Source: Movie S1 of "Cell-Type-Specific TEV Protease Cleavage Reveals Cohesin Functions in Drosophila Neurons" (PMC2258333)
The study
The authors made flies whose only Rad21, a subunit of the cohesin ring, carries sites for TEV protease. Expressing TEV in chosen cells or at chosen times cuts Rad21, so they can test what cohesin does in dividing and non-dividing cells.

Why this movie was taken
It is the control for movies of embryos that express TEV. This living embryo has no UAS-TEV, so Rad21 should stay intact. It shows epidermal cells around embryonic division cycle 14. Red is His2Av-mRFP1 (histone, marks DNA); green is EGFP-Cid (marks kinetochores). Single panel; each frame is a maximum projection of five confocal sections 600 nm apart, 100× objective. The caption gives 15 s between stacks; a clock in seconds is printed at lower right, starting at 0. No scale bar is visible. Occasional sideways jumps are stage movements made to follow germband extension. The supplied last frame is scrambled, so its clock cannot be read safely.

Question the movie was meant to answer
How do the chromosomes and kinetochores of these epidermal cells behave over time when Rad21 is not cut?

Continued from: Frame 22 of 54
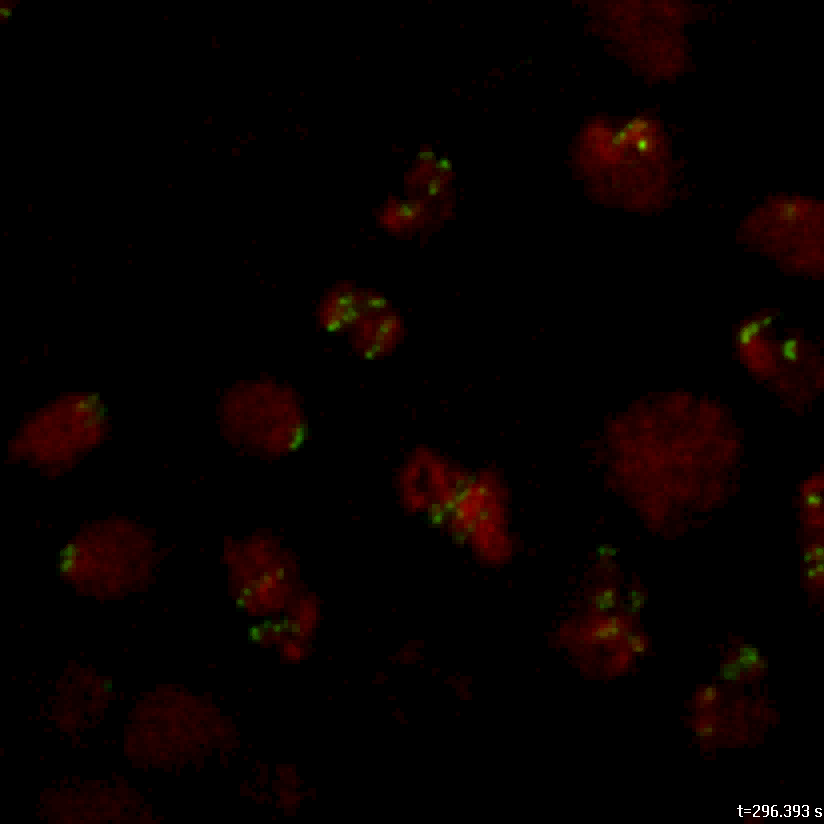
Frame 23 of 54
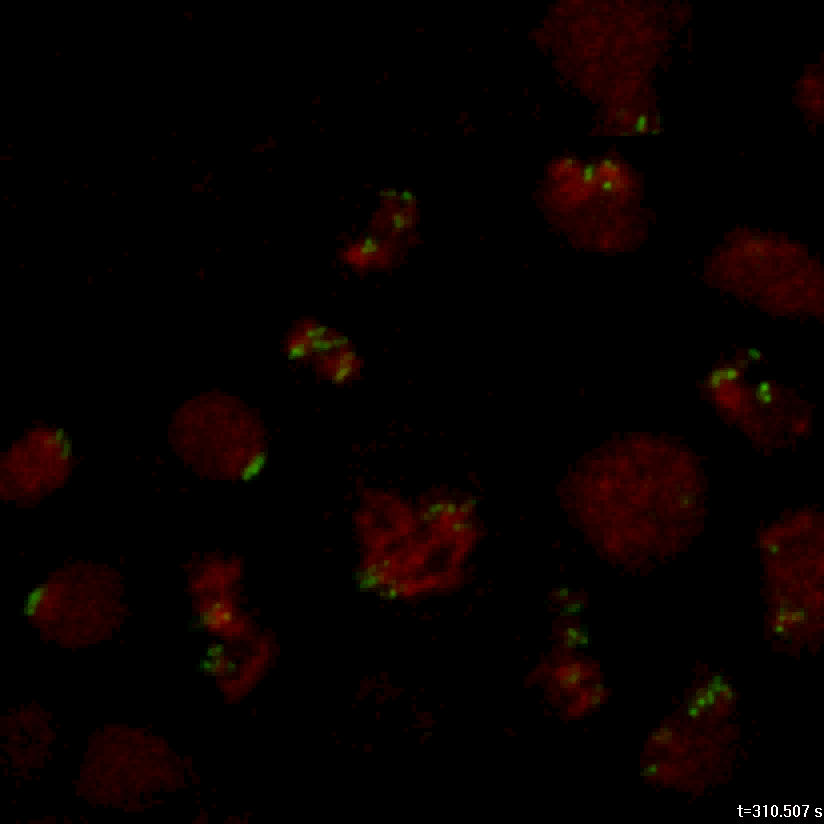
The prometaphase cell has entered anaphase: within one 14 s interval, its sister chromatids have come apart. The Cid spots bunched across the middle of the chromosome bar at 296 s now form two groups at opposite edges of the chromatin, separated at right angles to the old bar, as expected if it lay across the spindle. No Cid is clearly left midway, so the centromeres probably released almost together. That fits abrupt separase cleavage of intact Rad21, with spindle forces pulling kinetochores poleward. Chromatin strands and gaps still fill the space between the groups, probably long arms trailing their centromeres and not yet fully disengaged. The broad bar of the stack before was thus probably already a metaphase configuration with protruding arms, and never needed to become a neat plate.

Two other cells have moved on into prometaphase. The former prophase candidate is a narrow, lumpy chromosome mass whose Cid rows have shortened into clusters without moving apart. In the lower-right cell, the large nucleus seen before has shrunk to a compact, bright lump with several Cid spots strung out beyond it, probably centromeres of chromosomes not yet gathered. The earlier daughters keep their outer Cid caps.

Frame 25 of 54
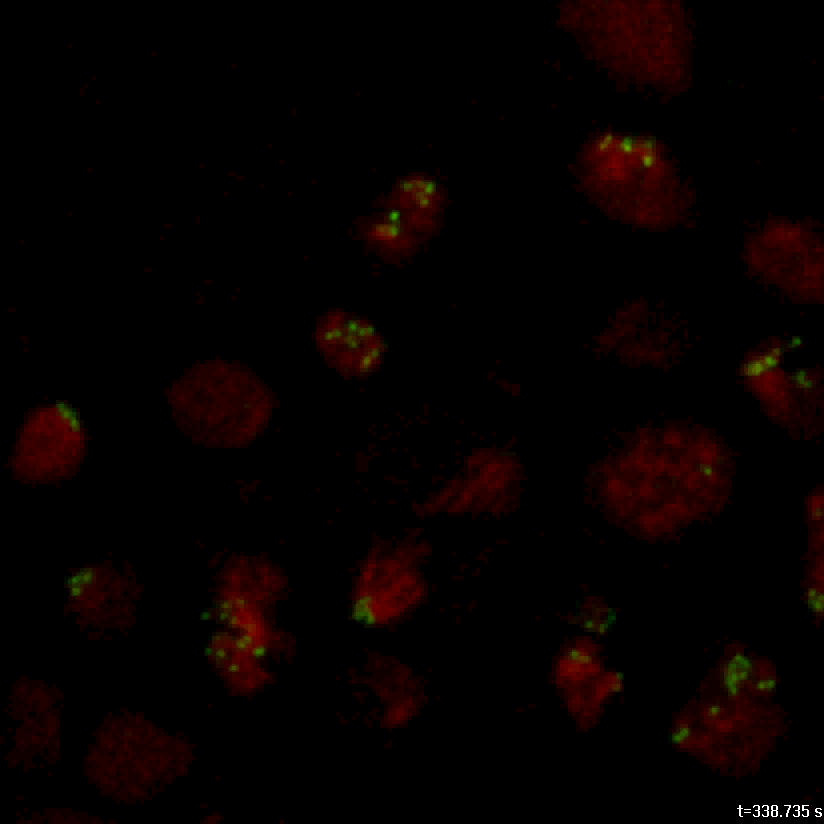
The second dividing cell is finishing sister separation: its chromatid arms have disengaged within about 28 s of the first clear Cid split. At 324 s irregular strands still join the two sets, but by 338 s a clear gap separates them, with arms trailing toward it in parallel streaks. This supports the earlier view that centromeres part first and long arms follow. Losing arm cohesion after timely Rad21 cleavage would allow this, and no lasting bridge is visible. One set leads with a tight Cid cap. Its sister shows two spots at 324 s and then none, probably because that end tilted out of the slab.

Beside it, toward the older daughters, the former large prophase candidate advances in prometaphase: its Cid clumps become many discrete spots over lumpy chromatin, without segregation. The lower-right cell stays a compact, lumpy mass with some Cid spots lying outside it, so its chromosomes are also still being gathered. A large, nearly Cid-free nucleus has coarsened over both stacks, possibly early prophase condensation, though a depth change remains possible. One older daughter keeps its round shape but loses its Cid cap, most simply through a depth shift.

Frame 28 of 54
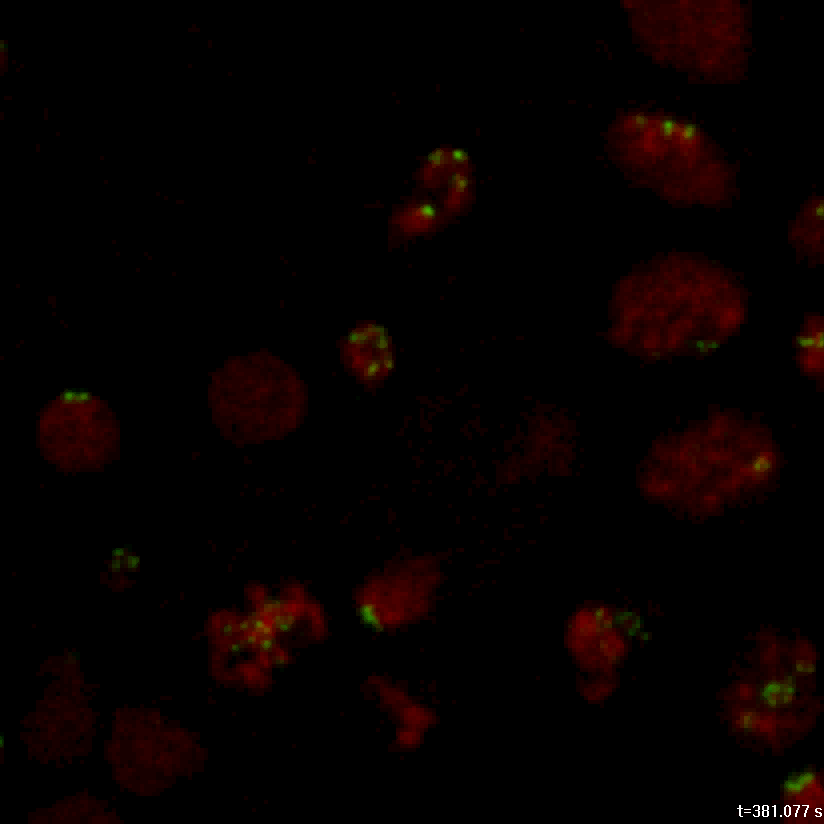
The cell beside the recent division is now more convincingly in prometaphase, with chromosomes gathered by their centromeres. Its chromatin looks like a narrow bar at 353 s, then opens by 381 s into thick, lumpy arms splayed around a central band of Cid. This repeats the layout its neighbour showed before anaphase, and fits spindle capture at kinetochores while intact cohesin keeps sisters together. Cid has not formed two separating groups. The bar was brief, so it may have been a tilted view rather than a plate. The lower-right cell holds bright, lumpy chromosomes with Cid grouped along one side, and bright lumps of a third cell, without visible Cid, have come into view between the two, so several neighbours are probably in prometaphase together.

The recently divided cell is moving toward telophase. Its visible daughter draws in its streaky arms and becomes smoother, keeping a tight Cid cap, while its sister fades, most simply by leaving the slab. An older post-mitotic nucleus near the field edge becomes rounder and larger with Cid still on one side, so Rabl polarity again survives nuclear rebuilding.

The large coarse nucleus stays mottled without clear progress. An equally mottled neighbour brightens and gains Cid at its rim, probably by entering the slab.

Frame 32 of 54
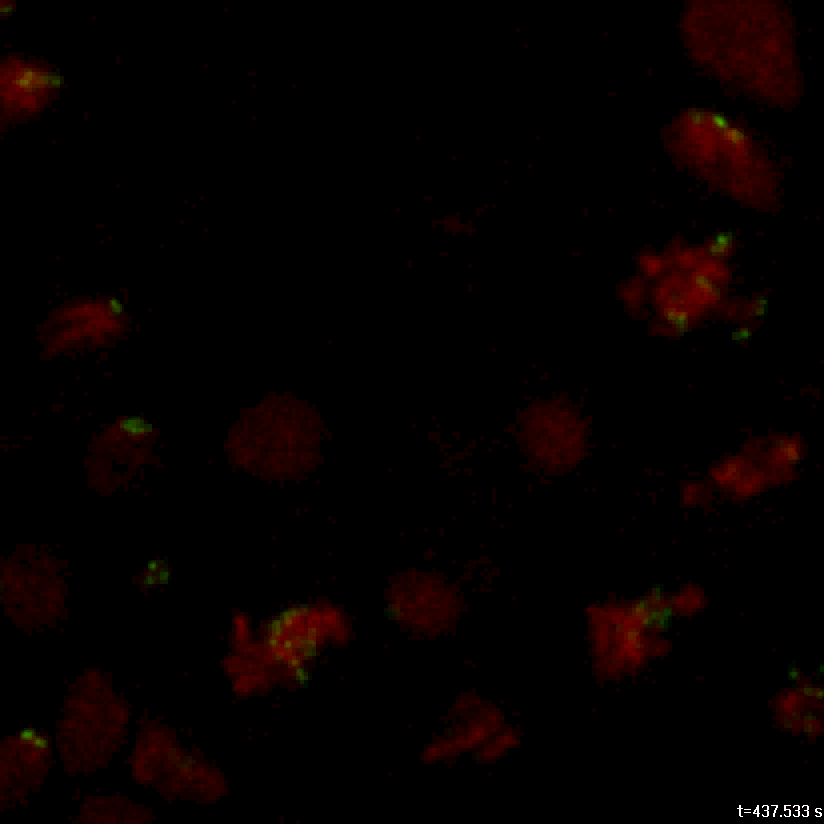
Two neighbouring epidermal cells are now entering mitosis, so this patch is becoming locally clustered in its divisions, as known for cycle 14 mitotic domains (PMC9262390). The mottled nucleus that recently entered the slab coarsens by 409 s, and by 437 s its smooth oval outline has collapsed into a lumpy chromosome mass. Cid spots lie on outlying pieces, probably chromosomes not yet congressed after nuclear envelope breakdown. The nucleus below it, the one I called early prophase, loses its oval outline slightly earlier and by 423 s has narrowed into lumps, though part of that may be lost depth.

The lower-left prometaphase cell still holds its sisters together. Its Cid goes from a central band to curved rows flanking chromatin, which could be sister kinetochores under tension or imminent anaphase, but there is no gap yet. The lower-right cell also splays arms around Cid.

Drift brings in a streaked, Cid-led chromatid set, probably anaphase, its sister unseen. The recent telophase daughter rounds up. Its sister comes back into view as a rounding nucleus, with Cid at the end facing away from its partner at 423 s, so its earlier fading was a depth shift.

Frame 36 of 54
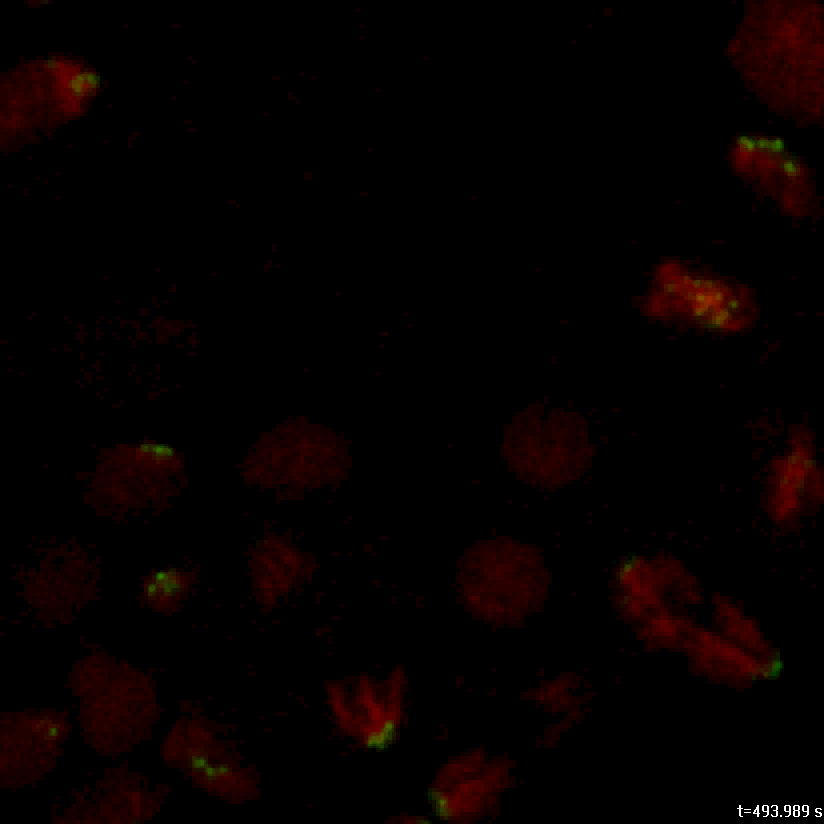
Three neighbouring epidermal cells separate their sisters within about 45 s of one another, strengthening the case for locally clustered divisions. In the lower-left cell, the curved Cid rows did herald anaphase: Cid lies on opposite sides of the chromatin by 451 s, and a gap divides the two sets by 465 s. The Cid spots then converge into a tight cap ahead of V-shaped arms, as expected when kinetochores are drawn to a focused pole. The sister set fades, probably by leaving the slab.

A cell between these two stretches apart by 465 s. One thin arm spans its gap at 480 s but is gone by 494 s, so it was probably a late-resolving arm, not a lasting bridge. The lower-right cell splits its Cid by 480 s, with arms still close together at 494 s.

In the upper-right cell, outlying Cid-bearing chromosomes join a compact bar in about 57 s, so congression is advancing while sisters stay together. Its neighbour at the field edge also narrows into a Cid-containing band.

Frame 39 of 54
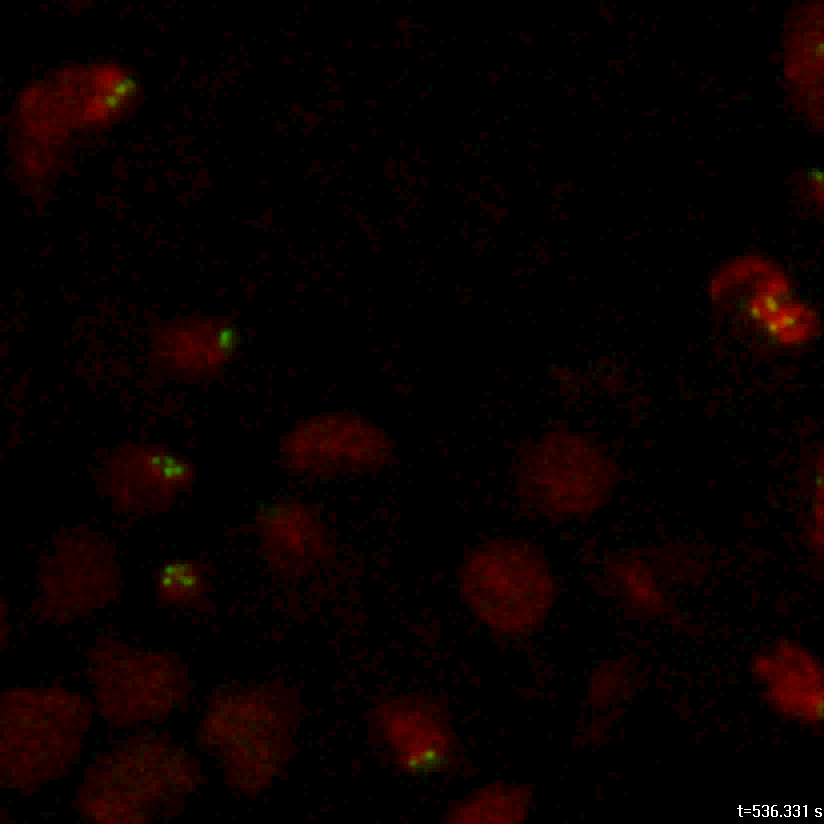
The lower-right epidermal cell completes the step its neighbours took earlier: its chromatid arms, still close together at 494 s, are parted by a clear gap at 508 s with only thin tails pointing inward. The sets keep moving apart with no lasting bridge, as expected if cohesion was lost on time. The inner set then fades, probably by leaving the slab.

The lower-left cell's daughter draws its V-shaped arms into a compact mass behind its Cid cap within 42 s, so it is passing from anaphase into telophase.

The upper-right cell still holds its sisters together. The compact bar I read as advancing congression does not last: it broadens at 508 s, then chromatin curls out as an arc from one end, probably long arms lying outside the spindle. Its Cid resolves into a few spots, some side by side, possibly sister kinetochores under tension, but no groups separate. Its neighbour at the field edge drifts mostly out of view before its fate is clear.

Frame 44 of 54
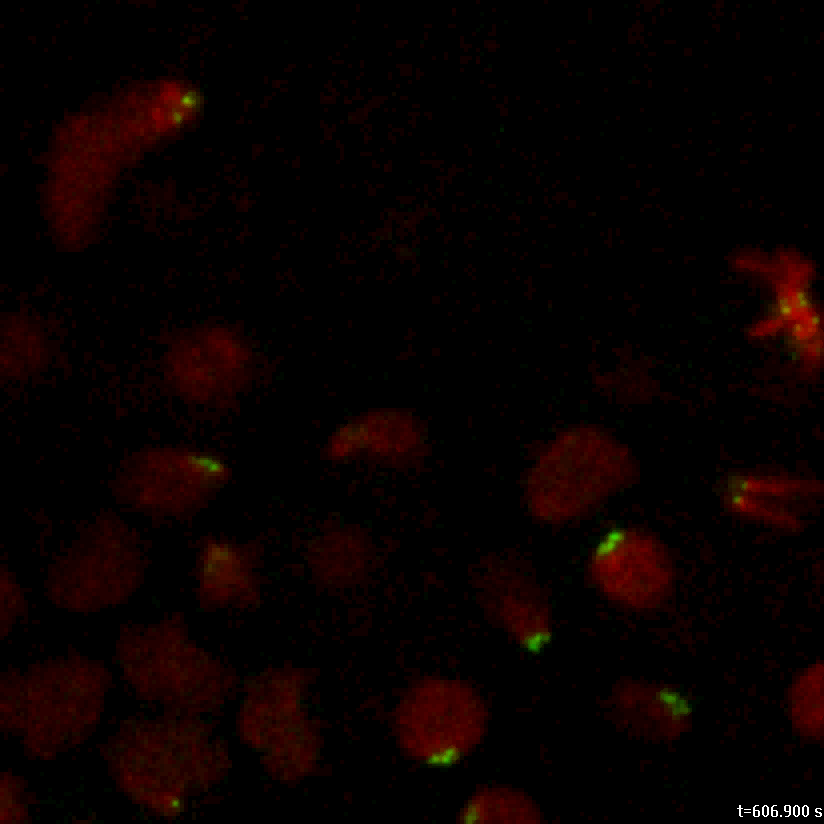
A new anaphase at the field edge shows its chromatids being pulled centromere-first. A first Cid spot appears at the very edge at 579 s, and by 607 s the Cid front has moved well inward, while neighbouring nuclei shift far less, so poleward motion probably carries it. Long, parallel arms trail behind, but the sister set is out of view. The set emerges just where the upper-right cell's neighbour had drifted to the edge, so it is probably that cell dividing, about 155 s after its nucleus lost its oval outline.

The upper-right cell still holds its sisters together. Its arms splay in several directions around central Cid spots, some apparently paired, as expected for bioriented sisters under tension. About 170 s have passed since its nuclear outline collapsed, similar to the first prometaphase cell followed to anaphase, so this need not be a delay.

The faded inner set of the lower-right division probably returns at 578 s, its Cid cap facing away from its sister, which supports a depth shift. It rounds up by 607 s. The faint second set of the cell that divided between the two also regains a Cid cap, at the end away from its sister. The lower-left division's daughter swells into a rounder nucleus, its Cid still at one edge, so Rabl polarity persists through nuclear rebuilding.

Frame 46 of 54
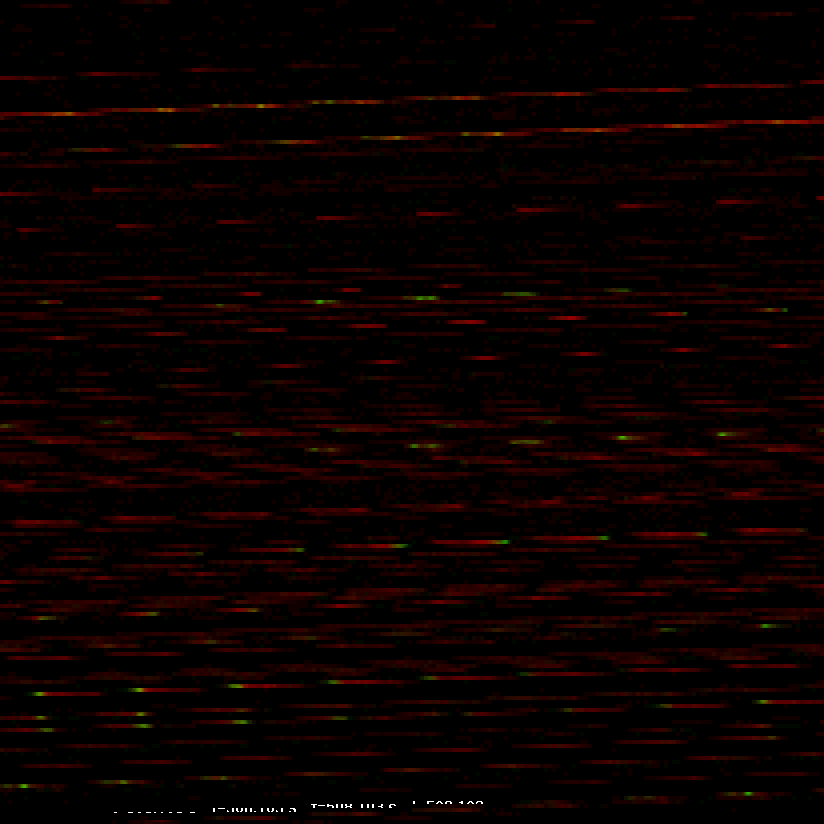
The chromatid set at the field edge is continuing anaphase. By 621 s its Cid front has moved further inward while neighbouring nuclei barely shift. Its trailing arms, previously cut by the edge, now end inside the field as two converging, parallel streaks. With the whole set in view and no chromatin connecting it to the edge, no bridge is visible, which fits complete release of the sisters, although the other set is still unseen.

The upper-right cell still holds its sisters together. Its Cid spots look slightly more distinct, some side by side across the chromatin, as expected for bioriented kinetochores under tension, but there is no gap between groups and the arms remain splayed.

In the rounded daughter nearby, the Cid cap now resolves into several spots on the same side, so Rabl polarity holds; the loosening may be only a tilt. Cid appearing in two other places probably reflects depth shifts.

The current frame is scrambled, so cell state after 621 s cannot be judged.

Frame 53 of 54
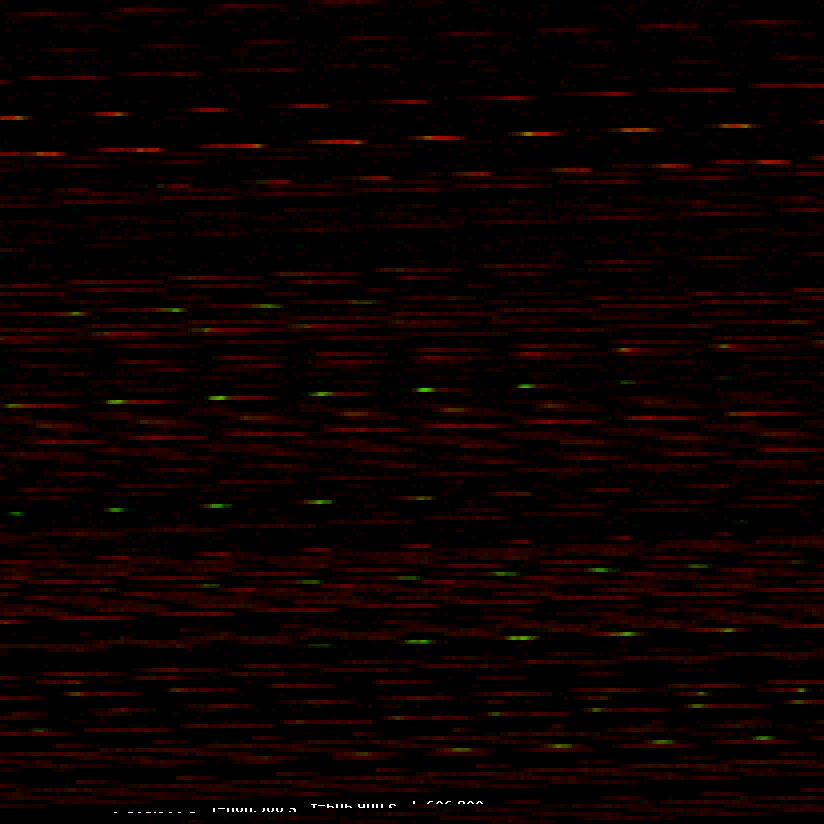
No new cell behaviour can be read from this interval. The images are scrambled, breaking each nucleus into repeated streaks, so changes in Cid or histone signal cannot be assigned to a nucleus, a pole or a chromosome arm. Their streaks match, line by line and in order, the intact stacks from 522 to 607 s, in agreement with the partly legible clocks. These are therefore garbled copies of stacks already described, and the Cid signals that come and go are not later mitotic events or independent support for earlier ones.

The evidence therefore still ends at 621 s. By then several cells with presumably intact Rad21 had kept their sisters together through prometaphase, then parted them centromere-first without a lasting bridge. The upper-right cell was last seen with its sisters still together, so whether and when it entered anaphase stays unknown, and its wait cannot be called a delay.

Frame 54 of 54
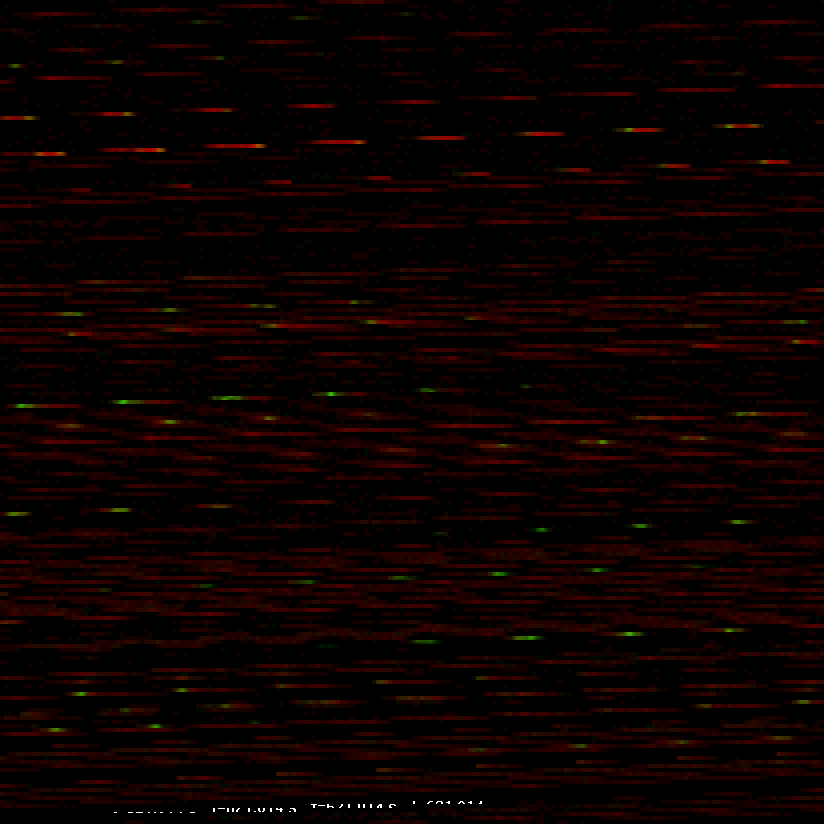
The epidermal cells cannot be followed any further, because this image is scrambled too and its Cid and histone streaks cannot be assigned to nuclei. Its lines match the intact view at 621 s better than any other stack, as its partly legible clock suggests. It is therefore a garbled copy of that last view, so the changed Cid streaks are not new mitotic events, and the upper-right cell's anaphase remains unseen.

The control's answer therefore rests on the intact stacks. Cells kept their centromeres grouped within one chromosome mass during prometaphase, for roughly 140 to 190 s where entry and anaphase could both be judged, then separated them within about one or two stacks; long arms followed, and no bridge lasted. Where daughters could be followed, Cid stayed on the poleward side as their nuclei rounded up. This is what intact Rad21, cut only at anaphase onset, would predict. Neither cohesin nor separase is labelled, however, so attributing this behaviour to Rad21 depends on comparison with TEV-expressing embryos.

